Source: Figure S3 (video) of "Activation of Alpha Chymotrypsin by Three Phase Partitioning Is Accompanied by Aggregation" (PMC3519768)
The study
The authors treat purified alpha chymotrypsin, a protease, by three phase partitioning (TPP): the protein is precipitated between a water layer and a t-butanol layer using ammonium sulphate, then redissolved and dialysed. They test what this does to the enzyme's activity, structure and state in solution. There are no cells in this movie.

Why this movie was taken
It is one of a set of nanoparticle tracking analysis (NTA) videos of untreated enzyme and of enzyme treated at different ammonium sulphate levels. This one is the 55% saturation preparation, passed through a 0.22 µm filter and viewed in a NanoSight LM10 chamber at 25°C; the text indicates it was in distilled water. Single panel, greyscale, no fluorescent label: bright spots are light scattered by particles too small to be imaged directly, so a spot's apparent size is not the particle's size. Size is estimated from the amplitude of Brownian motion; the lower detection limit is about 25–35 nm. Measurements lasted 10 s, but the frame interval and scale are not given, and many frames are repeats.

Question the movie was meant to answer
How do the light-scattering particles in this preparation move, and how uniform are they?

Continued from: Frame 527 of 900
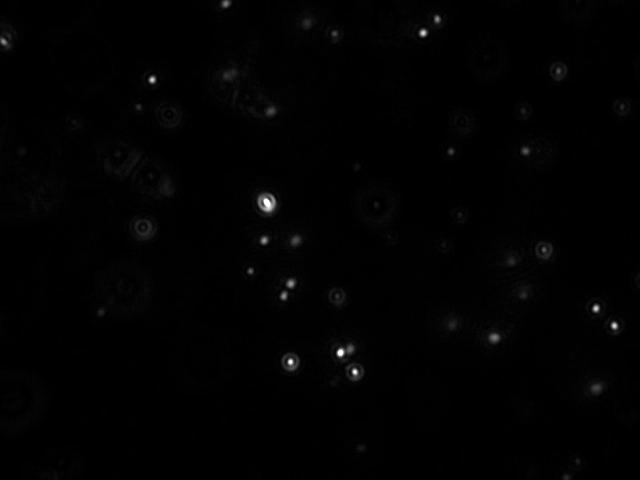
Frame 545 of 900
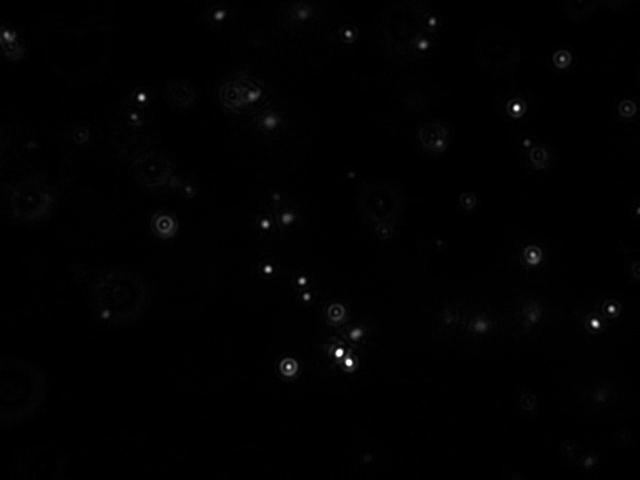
The preparation's strongest scatterer flashes its way down to a low level: from a lengthened core with thick rings it drops to a faint spot within about four frames, flares back with rings, collapses again, rebounds weakly as a small compact spot and nearly vanishes. Two small neighbours stay visible throughout, so shared illumination still cannot explain it. The swings fit an irregular assembly turning, while the weaker rings and peaks late on may mean a shift in depth as well. The steady ringed particle near the bottom also shows a lengthened core for a moment, then a round one without collapsing, so elongation is weaker evidence for irregular shape than I suggested last time.

Encounters keep changing partners. Near the bottom, the soft newcomer is left behind and drifts away as the compact particle meets the ringed one; that bright pair stays close for about 12 frames while turning, so contact is unresolved. At lower right, two scatterers swing past each other and remain distinct. A faint ringed particle at upper right sharpens into a bright spot, probably diffusing into focus. No growing clump appears.

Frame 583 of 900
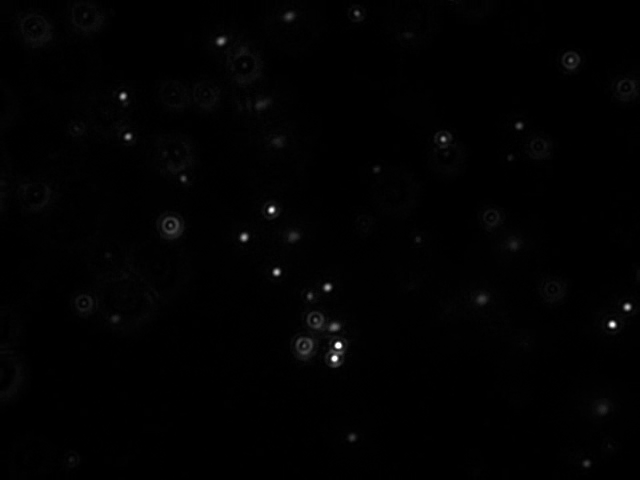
A slower dimming now appears beside the fast flashing of this preparation's strongest scatterer. That assembly nearly vanishes three more times and more than doubles or halves between most views two frames apart, almost in place, ending bright again. The large ringed particle to its left also fades to about a third and recovers, and a ringed one at upper right weakens and returns at about the same time, but both change over several frames and do so once. The assembly's steady companion and the bright bottom pair do not follow, so field-wide flicker is unlikely; locally uneven illumination or depth may explain the slow changes, while the abrupt repeated ones still set this assembly apart and fit tumbling.

The bottom pair, left unresolved last time, opens to a clear gap for about 15 frames, so it was not bonded. It then overlaps, swings upright and ends touching again. A small particle above touches a ringed neighbour and leaves, while the lower ringed particle approaches and its core fades. Five scatterers now crowd there but remain distinguishable, so weak attraction is possible, not shown. Two bright particles on the right fade gradually, one as its rings broaden, probably by leaving focus.

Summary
Precipitation with ammonium sulphate and t-butanol crowds chymotrypsin molecules together, and redissolving should free them. Single molecules are invisible here, so the detectable scatterers are probably multi-molecule assemblies, although protein identity is untested. Several dozen are already dispersed at frame 35. From then to 583, the last stretch I examined, water collisions drive them in largely independent directions, and diffusion through depth renews the visible population (clear at 217–273 and 377).

Close pairs repeatedly form and part. Three particles near the bottom overlap as one spot and reopen by 335; the tight upper crowd of 443 spreads by 485; the trio below centre separates by 509. A five-particle crowd remains at 583, with its members distinguishable. One strong central scatterer flashes throughout: its brightness changes more than twofold in nearly half of the views taken two frames apart, while its rings stay similar in width and its neighbours stay steady. That fits tumbling of an irregular assembly better than depth, interference or shared illumination. No growing clump appears.

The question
The movie answers how the particles move: by independent Brownian wandering. Mean squared displacement grows in proportion to time, and the shared drift is about a thirtieth of a typical two-frame step. Encounters are mostly reversible (319–335, 485–527).

Uniformity is better than single tracks suggest. Brightness and ring width vary widely (35, 443, 583), but depth, illumination, overlap and tumbling alter both. Mobility is the fairer guide. Up to 583, 56 tracks of at least 40 two-frame steps differ in mean squared step by only 11%, within the 9–13% or so that identical particles would show by chance. The same measure finds a real spread in the untreated enzyme's movie (23%) and in the 65% preparation (26%), and a smaller one at 75% (15%). The particles followed here are therefore close to uniform in hydrodynamic size. The limits are that long tracks favour bright particles, faint or briefly seen ones are left out, and anything below the detection limit is unseen. Absolute size needs the scale and frame interval.

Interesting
1. Detectable assemblies exist despite 0.22 µm filtration, and they move alike. They might be survivors of precipitation, re-formed aggregates, or contaminants. At 65% and 75% the mean squared step is only about half as large, which would mean larger particles if the settings matched. I am confident of the narrow mobility, not of composition or of the cause. Test filtered water blanks, measure counts over time after filtration, dilution and denaturant, and assay activity on separated fractions.

2. Neighbours crowd and exchange partners without evident bonding (297–583). Chymotrypsin is basic, so if the assemblies are protein, charge repulsion in low-salt water could keep them apart, while weak attraction could prolong encounters. Reversibility is well supported; the forces are a guess. Measure zeta potential, vary pH and salt, and compare encounter lifetimes with Brownian simulations.

3. One scatterer flashes while every neighbour followed nearby stays steady (47–61, 401–443, 495–509). Light scattered by single rod-shaped particles is known to fluctuate as they rotate, fast enough to report rotational diffusion (PMC10339794), so an irregular assembly is my preferred reading, with moderate confidence. It diffuses perhaps a third more slowly than average, near the edge of chance, so it may be somewhat larger. Electron microscopy, depolarised light scattering and shorter exposures could test this.

